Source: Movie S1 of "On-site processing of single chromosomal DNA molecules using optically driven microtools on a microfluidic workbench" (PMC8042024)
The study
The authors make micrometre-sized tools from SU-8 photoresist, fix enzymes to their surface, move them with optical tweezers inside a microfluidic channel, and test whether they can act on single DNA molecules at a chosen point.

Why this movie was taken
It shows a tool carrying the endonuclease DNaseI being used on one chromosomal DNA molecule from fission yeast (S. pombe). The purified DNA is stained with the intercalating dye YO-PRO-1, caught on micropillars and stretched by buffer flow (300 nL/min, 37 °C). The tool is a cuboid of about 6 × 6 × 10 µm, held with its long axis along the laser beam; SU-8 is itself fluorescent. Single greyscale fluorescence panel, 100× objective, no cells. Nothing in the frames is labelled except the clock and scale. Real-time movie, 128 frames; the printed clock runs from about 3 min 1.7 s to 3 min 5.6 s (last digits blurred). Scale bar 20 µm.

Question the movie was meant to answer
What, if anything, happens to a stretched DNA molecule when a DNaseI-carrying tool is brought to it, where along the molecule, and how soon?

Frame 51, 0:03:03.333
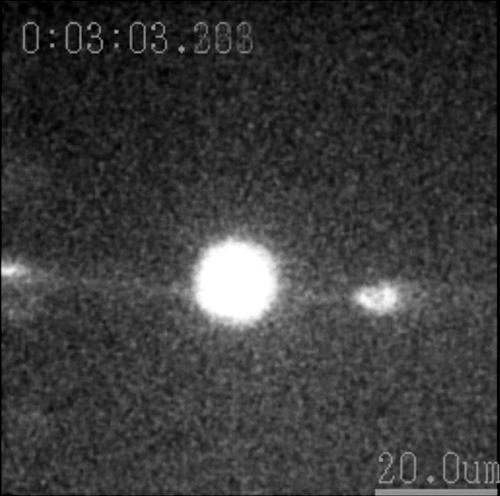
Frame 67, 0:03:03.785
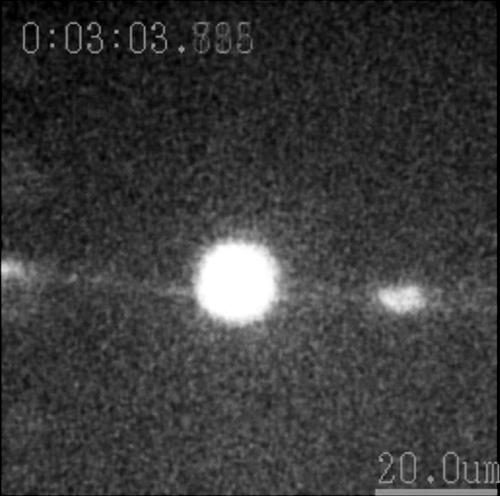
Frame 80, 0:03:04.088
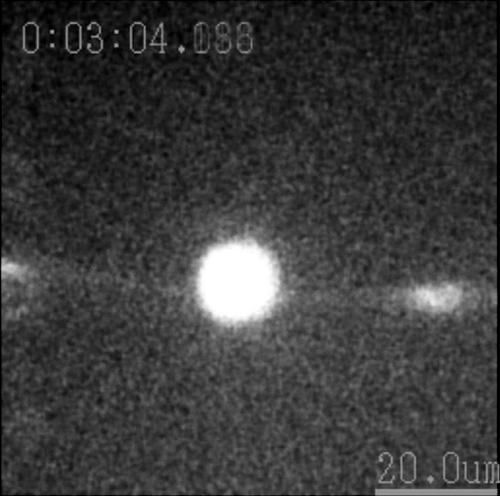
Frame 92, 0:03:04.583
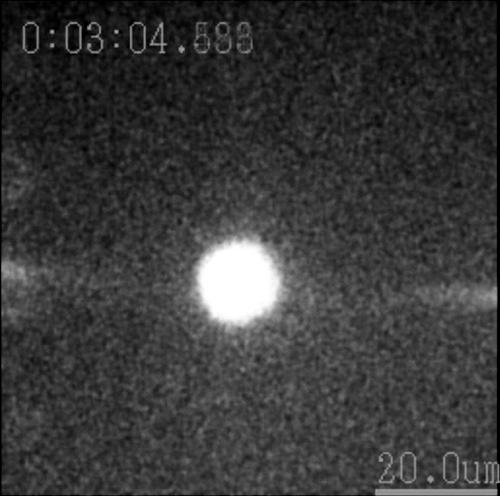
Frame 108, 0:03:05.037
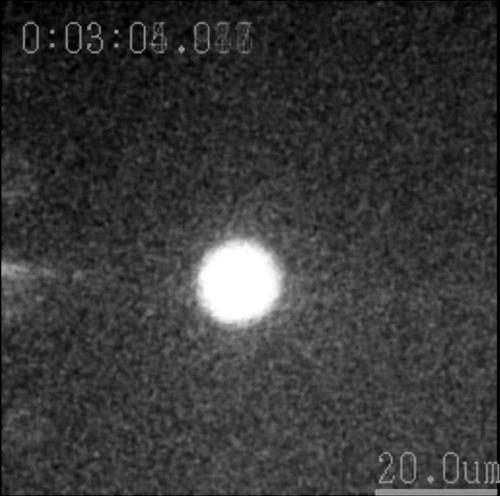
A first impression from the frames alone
The tool yields downstream, then springs back as the strand is released. Seen in frames: the tool creeps downstream by about 0.5 µm while the bunch slides and returns upstream by about 0.65 µm around frames 108-120, while the pillar hazes stay put. At the same time the downstream line fades and the anchored DNA begins to brighten. Established: a trapped object is displaced roughly in proportion to the force on it. Inference: the tool may be recording the pull of the DNA, and the sudden return would then time the release better than the hidden contact can. One caution is that by eye the tool ends slightly upstream of where it sat before contact as well. A pure unloading should return it to its unloaded position, so trap steering or a focus-related shift may contribute.

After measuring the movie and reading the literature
DNA-cutting tool drifts downstream, then abruptly jumps back
In one movie, a laser-held tool touching a flow-stretched DNA molecule crept about half a micrometre downstream and then, within about a tenth of a second, jumped about 0.65 micrometres back, which may be the sudden loss of the DNA's pull but could also be an unrecorded movement of the laser.

Three tests that the DNA-pull reading needs cannot be run here: a laser log, a calibrated trap, and a tool without enzyme or DNA. A fourth, loss of the downstream thread at the jump, was run and is not significant. This is one event in one movie.

A flow-stretched fission yeast DNA molecule is brought against a laser-trapped tool carrying DNaseI. The first reader saw the tool drift downstream and spring back, and took this as a record of the DNA's pull.

The movement is real. Fitting the tool's rim in every frame, it is steady before contact (sd 0.1 px), creeps 2.6-2.9 px downstream (0.43-0.48 um) from about frame 40 to 104, and returns 3.9 px (0.65 um). Four rim thresholds and both edges agree, and a synthetic shift is recovered. Two pillar hazes do not follow, within about 1 px. The recording is frame-averaged; allowing for this, the return took no more than about 3 frames, starting at 111-113. No other jump of this size occurs.

Why it moves is not settled. A trapped object shifts with the force on it (established). The creep runs while the downstream bunch slides, creep and return share an axis, and the rim size recovers with the return. The approach was made by moving the pillars past a nearly still tool, so the laser was probably fixed in view (inference). Loss of a DNA pull is the best single account, at 50%.

Several measurements go against it. The tool ends 0.3 um upstream of where it sat before contact, which simple unloading does not predict. The DNA at the upstream pillar starts to recover at about frame 105, well before the jump, and shows no upward step at 113. Its apparent link with tool position disappears once trends are removed. About 1 px of creep happens after the bunch has gone. An unlogged laser movement (32%) or a tilt (12%) therefore stays open.

The paper reports cutting and time to cut, 1.2 +- 0.8 s (N = 25); Fig. 5a draws the tool unmoved. The passages read never mention tool displacement. The nearest work opened, PMC4686980, already shows a trapped lithographic probe deflected along DNA and snapping back. What is left as new is one such movement around a cutting event.

The deciding test is to repeat with enzyme-free tools and without DNA, logging the laser and calibrating the trap. If the jump needs DNA and scales with flow, the tool times final release, here about 2.5 s after contact.

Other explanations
1. Laser or trap moved by the operator or set-up: about 32%. For: step-like, overshoots the start, comes about 20 frames after the bunch left view. Against: the in-plane approach in this movie was made by the stage; the return lies along the creep axis. No log; the set-up papers cited in Methods were not read.
2. Tool tilts, turns or shifts axially, with or without DNA: about 12%. For: radius and squareness change, and the left edge moves more than the right (4.3 against 3.4 px). Against: both edges and four thresholds agree. It could itself be a response to DNA load.
3. Flow or pump change: about 4%. For: drag displaces a trapped tool. Against: needs a flow step at frame 113; the upstream DNA shows no upward step then, and recovers from about 105.
4. Stage drift, focus, bleaching, splicing or saturation: about 2%. Against: pillars still within about 1 px, background 63.5-64.7 over frames 105-120, no frame-difference jump near 113, synthetic shift recovered.

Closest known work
Nearest: PMC4686980 (passages opened). An optically trapped triangular microstructure scanned along suspended DNA is deflected by a DNA-bound protein (144 interactions) and above a peak force 'rapidly returned to its non-deflected starting position'. Same: trapped lithographic tool, deflection along DNA, sudden return read as force release. Differs: calibrated force, no nuclease, no cut, returns to its start.
PMC8653695 (passages opened): Cas12a cutting DNA held between two trapped beads. Same: nuclease on tensioned DNA in optical tweezers. Differs: free enzyme, beads at the DNA ends; the passages read do not describe bead recoil.
PMC7570390 (search listing only): video-tracked microtool displacement used for cell elasticity.
PMC8042024 (source, opened): same experiment, does not report the movement.
Left as new: only that an enzyme-bearing tool makes such a movement around a cutting event, seen once. The searches cover openly licensed PMC titles and abstracts.

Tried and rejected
- Low-threshold centroid: contaminated by halo and strand; replaced by rim fits. The first rim script failed.
- Thread loss at frame 113: looked sharp in the averaged trace, but the drop was within control rows after undoing the averaging. Not counted.
- Tool/spot correlation of -0.91: a shared trend; gone or reversed on detrending. Dropped.
- Upstream recovery as a marker of the same release: its break is at frame 105, not 113. A fitted 'step' of -10 at 113 reflects the curved recovery, not a real drop. Dropped.
- Force from displacement: no stiffness given.
- An earlier draft gave the DNA-pull reading 60% and called it partly supported; lowered after a check.

